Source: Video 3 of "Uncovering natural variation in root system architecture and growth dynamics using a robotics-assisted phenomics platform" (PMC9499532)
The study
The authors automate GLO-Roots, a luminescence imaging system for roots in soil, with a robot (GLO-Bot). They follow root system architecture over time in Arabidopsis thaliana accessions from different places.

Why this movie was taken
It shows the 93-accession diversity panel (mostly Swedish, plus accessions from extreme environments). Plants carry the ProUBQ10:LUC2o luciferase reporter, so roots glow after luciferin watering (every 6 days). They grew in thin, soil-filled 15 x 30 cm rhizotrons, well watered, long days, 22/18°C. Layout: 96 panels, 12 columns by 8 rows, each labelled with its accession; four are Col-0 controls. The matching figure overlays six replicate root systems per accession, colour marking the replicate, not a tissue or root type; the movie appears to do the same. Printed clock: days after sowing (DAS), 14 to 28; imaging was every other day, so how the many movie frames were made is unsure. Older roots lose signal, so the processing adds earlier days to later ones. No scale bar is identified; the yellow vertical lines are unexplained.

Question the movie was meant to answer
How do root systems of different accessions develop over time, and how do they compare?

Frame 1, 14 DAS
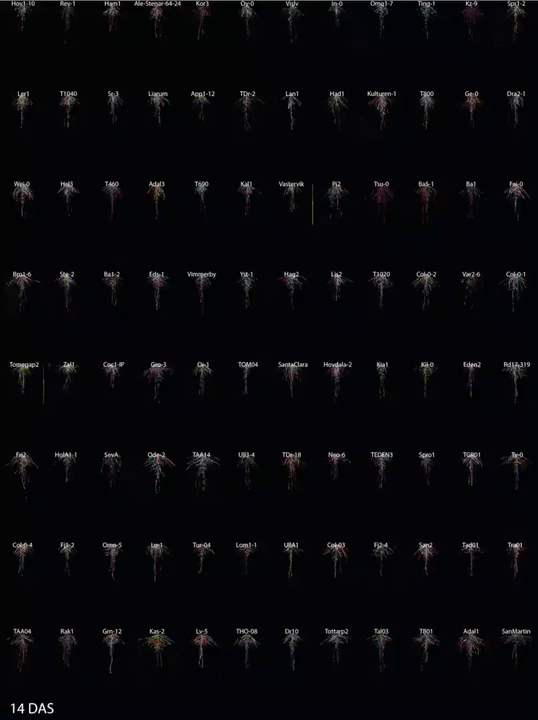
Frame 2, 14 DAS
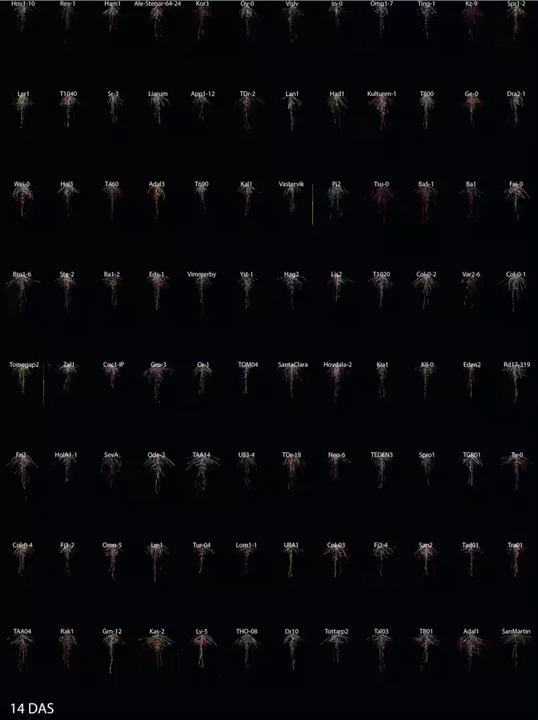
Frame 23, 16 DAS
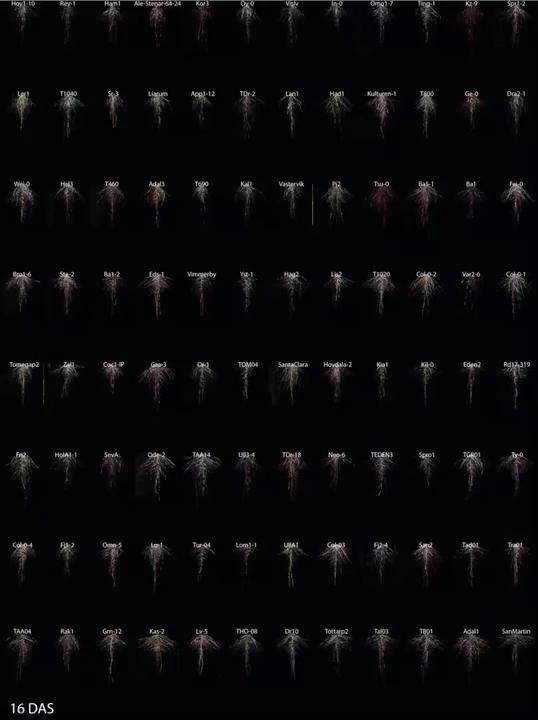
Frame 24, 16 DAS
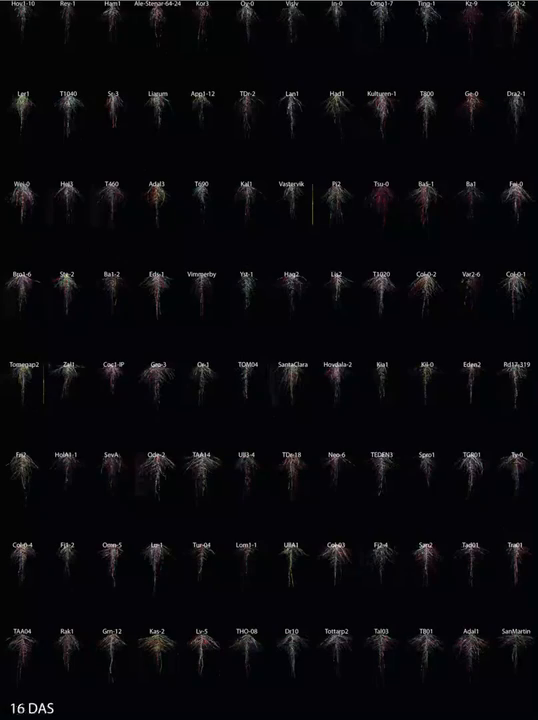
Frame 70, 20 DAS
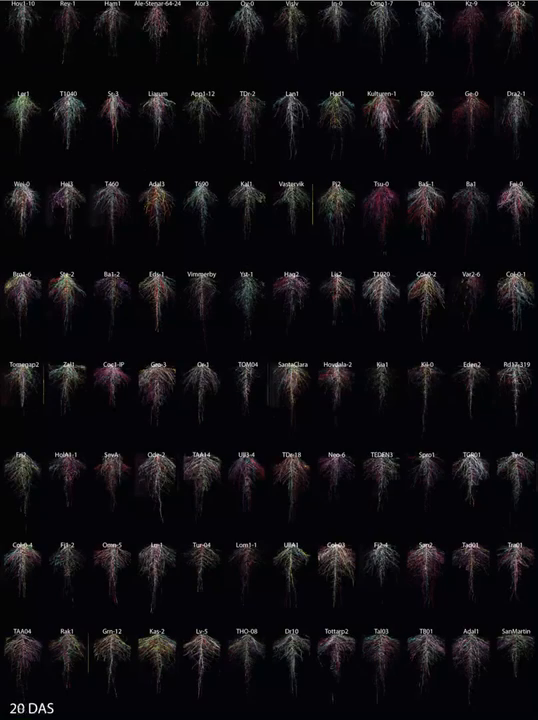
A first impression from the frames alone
TOM04 keeps a narrow root system through two weeks of growth. Seen: my notes record TOM04 among the smallest spreads at 14-16 DAS and the smallest from 18 to 28 DAS. It bears many short laterals along a deep axis, while Lom1-1, UllA1 and Spro1 lost their early narrowness. At a matched depth it is narrower than other accessions were, so simple delay does not explain it. It is also narrower than dimmer accessions, so low signal alone is unlikely. Inference: elongation of laterals may be limited separately from primary tip growth, or the lateral set-point angle may be steep. The background predicts variation but not this persistent form.

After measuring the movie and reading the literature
TOM04 roots stay narrow, without steep root angles
In one overlay of six plants, the Arabidopsis accession TOM04 is among the few narrowest of 96 root panels over two weeks; steep side roots do not explain it, and short or late side roots are likely but unmeasured.

What could not be tested comes first: lateral length, number, emergence and per-plant values are beyond this movie's resolution, so the cause of TOM04's form is open.

The first reader saw TOM04 as the narrowest root system for two weeks. The core is right but the wording is too strong. The evidence is one overlay of six plants in one movie with eight real time points. A vertical line beside TOM04 corrupts simple width, so I cropped panel edges. At a middle threshold TOM04's sideways spread ranks first to fourth narrowest of 96 panels on 8 of 8 days, but strictly first on only 2 of 8; Kia1 is often narrower. Its outer width almost fills the panel by 28 days. The axis is not especially deep either: depth is near median to 18 days and below it afterwards.

The reader's two controls mostly hold. At matched depth TOM04 ranks first to ninth of 53-91 panels, and at matched lit area first or second. Equalising midline brightness makes it narrowest on 8 of 8 days. However, outer width left after allowing for area and depth is often ordinary, deeper soil layers are less unusual, and off-axis light is ordinary at 14 days.

A steep angle is not supported: the authors' figure, ordered by angle, puts TOM04 54th of 96, and its new-growth angle is intermediate and stable. What remains is short or late laterals. Because earlier days are added to later ones, persistence is partly built in, so I measured newly lit root alone. It lies unusually near the axis until 20 days, with 32 new pixels at 18-20 days against a median of 116. Afterwards it is mostly ordinary at one threshold and moderately low at another. An early deficit with incomplete catch-up fits better than a lasting limit; this is inference.

One or two plants probably do not set the outline: Figure 4B shows many lateral colours and at least four separate main-root tips, and replicates represent three transgenic lines. Positions were fixed; several bin neighbours are wide, although Var2-6 is narrow too. Dim laterals remain the main rival, since new pixels rise just after luciferin watering, and a general growth delay is not excluded.

The paper pictures TOM04 but does not discuss it. Partly independent lateral and primary growth among accessions is already described on plates. This is a modest new case, checkable with the deposited per-plant data.

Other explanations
1. Steep lateral angle (about 5%). Against: TOM04 sits 54th of 96 in Figure 4B, ordered steep to shallow; its new-growth angle is slightly above zero and stable, in the intermediate cluster. Caveat: angles come from detected segments.
2. Lateral-specific low luminescence or missed thin laterals (about 22%). For: off-axis light is low relative to midline from 18 DAS; midline light adds up to six overlapping roots, so good alignment could inflate it; new pixels rise at 20-22 DAS, after luciferin watering of Part 2 plants. Against: midline of ordinary brightness, scaling strengthens the result, and off-axis light is ordinary at 14 DAS when the panel is already narrow.
3. Whole-plant delay or small plants (about 15%). For: lit area rank 4-9 and depth below median from 20 DAS. Against: depth near median to 18 DAS; narrow at matched depth. Germination per plant unknown.
4. Fixed rhizotron position (about 5%). For: relative positions were kept in every replicate, and bin-mate Var2-6 is also narrow at 20 and 28 DAS (rank 5 and 8). Against: T1020, TAA14, TB01, Tottarp2 in the same bin are wide.
5. Plain tail of a continuum (compatible with the others): Kia1, Kor3 and Rev-1 are comparable.

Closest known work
PMC9499532 (source, opened): the same plants; shows TOM04 in Figure 4B and measures width, depth and angle for all accessions, without discussing TOM04 or lateral length.
PMC6681317 (opened in passages): nearest other paper. 16 accessions on plates at 8-12 days; primary and total lateral length grow in parallel in some accessions, not in others. Same kind of separation; differs in age, plates and accessions.
PMC8831901 (abstract only): 241 accessions, 17 mature root traits; whether TOM04 is included was not checked.
PMC4589753 (abstract only): original GLO-Roots method.
A search for TOM04 found no paper about it. Left as new: only that TOM04 is narrow at matched depth and area despite a mid-range angle.

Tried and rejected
Raw width without edge masking: contaminated by the vertical line. Replicate colours in the movie: only 2 saturated TOM04 pixels at 20 DAS, so Figure 4B was used by eye. Outer width regressed on area and depth: z from -0.2 to -2.5 by threshold and day, weak partly because width saturates at the panel edge; kept as evidence against. Per-lateral tracing: not possible at this resolution. Video 2 viewed, not measured.

